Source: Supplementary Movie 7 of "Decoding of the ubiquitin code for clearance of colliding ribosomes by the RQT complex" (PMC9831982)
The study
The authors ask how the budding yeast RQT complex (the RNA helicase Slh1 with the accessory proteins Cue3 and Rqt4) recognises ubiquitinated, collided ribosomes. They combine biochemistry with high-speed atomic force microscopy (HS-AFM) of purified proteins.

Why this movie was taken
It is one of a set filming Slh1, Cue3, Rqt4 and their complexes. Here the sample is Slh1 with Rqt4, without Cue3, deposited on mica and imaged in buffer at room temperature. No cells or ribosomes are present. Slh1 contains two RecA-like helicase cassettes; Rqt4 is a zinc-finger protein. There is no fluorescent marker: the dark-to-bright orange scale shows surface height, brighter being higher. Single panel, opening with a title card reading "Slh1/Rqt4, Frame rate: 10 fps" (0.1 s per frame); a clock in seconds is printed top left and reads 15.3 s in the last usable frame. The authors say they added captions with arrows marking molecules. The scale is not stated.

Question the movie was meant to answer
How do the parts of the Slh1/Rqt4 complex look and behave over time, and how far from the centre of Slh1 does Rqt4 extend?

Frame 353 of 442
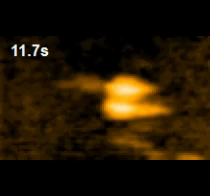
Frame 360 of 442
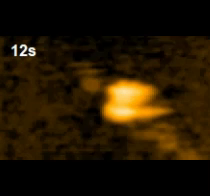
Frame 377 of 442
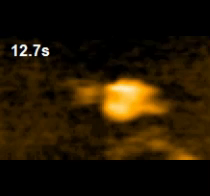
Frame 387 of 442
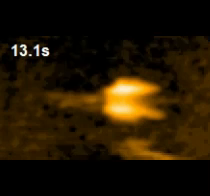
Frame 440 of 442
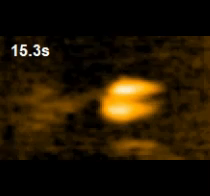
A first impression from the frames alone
Rqt4 changes its exit point on Slh1 near 13 s, gains reach and does not return. Seen: until about 12.4 s the Rqt4 chain leaves beside the same arm-side lobe. At 12.7 s it sits closer to the waist, and at 13.1 s it leaves at the waist. At 13.7 s it slants out past the far lobe, and at 14.2, 14.7 and 15.3 s it still lies at waist level or beyond. The earlier notes put usual reach at about 29 nm before and about 44 nm after. Slh1 does not visibly rotate. Established: ribosome-bound structures show Rqt4 touching both Slh1 cassettes (PMC9938168). Inference: one of two contacts may have let go while the other held, giving a stepwise lengthening of the free tether. Almost everything else in the movie reverses within a second, and this does not. Weaker adhesion to mica is the main alternative.

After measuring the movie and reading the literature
Rqt4's arm shifts its root on Slh1
In one filmed molecule (1 of 1), after 12.4 s rooted beside one lobe of the helicase Slh1, the flexible arm of its partner Rqt4 moved its exit point towards the middle of Slh1 within about a second, its thick base faded, and it was not back at its old root in any of the last 23 scans (2.3 s); why is untested.

This is one event in one molecule (1 of 1), and the tests that would settle its cause, more molecules, contact mutants and another surface, cannot be run on these files.

Rqt4 is a mostly disordered partner of the helicase Slh1. In this film one Slh1 lies on mica as two bright lobes, with Rqt4 as a faint arm to the left. The claim was that near 13 s the arm changes where it leaves Slh1, gains reach and does not return.

The change of exit point is real. Over 154 distinct scans, the arm's root sat on the arm-side lobe for 12.4 s, 5.6-5.9 nm from Slh1's centre in every sub-period, with no excursion lasting five scans. It then moved to the waist and beyond; 0 of the remaining 23 scans are back within the old range, though one, at 14.8 s, only just misses it. It is not only arm angle: the shift persists 2.6 nm from Slh1's edge. Slh1's lobes and centre stay put.

The first reader missed that the thick base also fades. It dims by half, and the brightest spot of the arm lies more than 8 nm out in 15 of 16 scans after 13.75 s, against 6% before.

Several measurements limit the claim. It is a sequence: root at 12.5-13.0 s, reach from 13.1 s, bright spot at 13.8 s. Reach is not permanently long: the authors' plot falls to about 26 nm near 14.5 s, and earlier peaks reach 45-47 nm. Summed arm signal rose 42%, not what simple release predicts, although background contaminates it.

The best reading, at about 40%, is that a compact part of Rqt4 beside the lobe came free while another part stayed bound. Structures allow it: the zinc finger sits on the C-terminal cassette and a second segment bridges the cassettes. But the film cannot say which lobe is which cassette, nor whether the freed part was held by Slh1 or by mica. Adhesion of the far tip alone explains the moved root poorly; adhesion of the base is a serious rival. A neighbouring particle just below may have triggered it. A slight tilt is possible, since one lobe brightened by 8-11%.

The source paper, the nearest known, plots the rise in reach (Fig. 4d) and the low tips without time (Fig. 4g); I found no comment on either and no measure of the root. What is new is the root shift and the fading base. Movie 8, with Cue3, shows the arm changing direction, but I could not measure an equivalent change. My searches found no other report of it.

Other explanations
1. The compact base was stuck to the MICA beside Slh1 and let go, with no change in binding to Slh1: about 28%. For: predicts the same loss of base, wandering root and longer reach; no test here separates it from the lead reading. Against: it kept one place beside the lobe for 12.4 s (weak). Loss of adhesion at the far tip only is less likely, because the root itself moved.
2. Small tilt of Slh1, or a tether from a hidden anchor slipping round the outline: about 16%. For: arm-side lobe 8-11% brighter, exit wanders. Against: lobes did not move.
3. Disturbance by the scanning tip or by the neighbouring particle, under the molecule from about 11.7 s and bright about 20 nm below at 12.5-13.0 s: about 10% as the whole account, possible as a trigger.
4. Full detachment and rebinding, or replacement by another Rqt4: about 5%. Against, by eye: arm signal stays beside Slh1 from 12.4 to 13.7 s.
5. Drift, splice or display scaling: about 1%. Against: Slh1 centre constant, scan count matches the clock, background steady.

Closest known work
PMC9831982 (opened): nearest; same movie, reach trace and tip map plotted. Left as new: the root shift and the loss of the thick base, in one molecule.
PMC9938168 (passages opened): Rqt4 zinc finger on C-terminal-cassette RecA1 plus a segment bridging the cassettes, rest flexible; static and on the ribosome; release of one contact not described in what I read.
PMC10076317 (passages opened): human ASCC3-TRIP4; TRIP4 docks mainly by its zinc finger on the C-terminal cassette; structural, not time-resolved.
PMC5681550 (search abstract only): HS-AFM of a fluctuating domain in Cas9, a related kind of event in another protein.
PMC9776203 (search abstract only): review of HS-AFM of disordered proteins.

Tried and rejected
Own automatic reach (chain-linking threshold) failed in 8 of 23 late scans, so Fig. 4d was read by eye. The root strip closest to Slh1 (0.9 nm) is contaminated by Slh1's halo. Whole-arm brightness rose 42%, so it cannot be used to claim conserved mass. Bright-spot tracking in Movie 8 locked onto Slh1's halo (about 2 nm) and gives no evidence either way. Slh1 orientation by ellipse fit was unstable; lobe positions were used. Drift, splice and rescaling rejected.

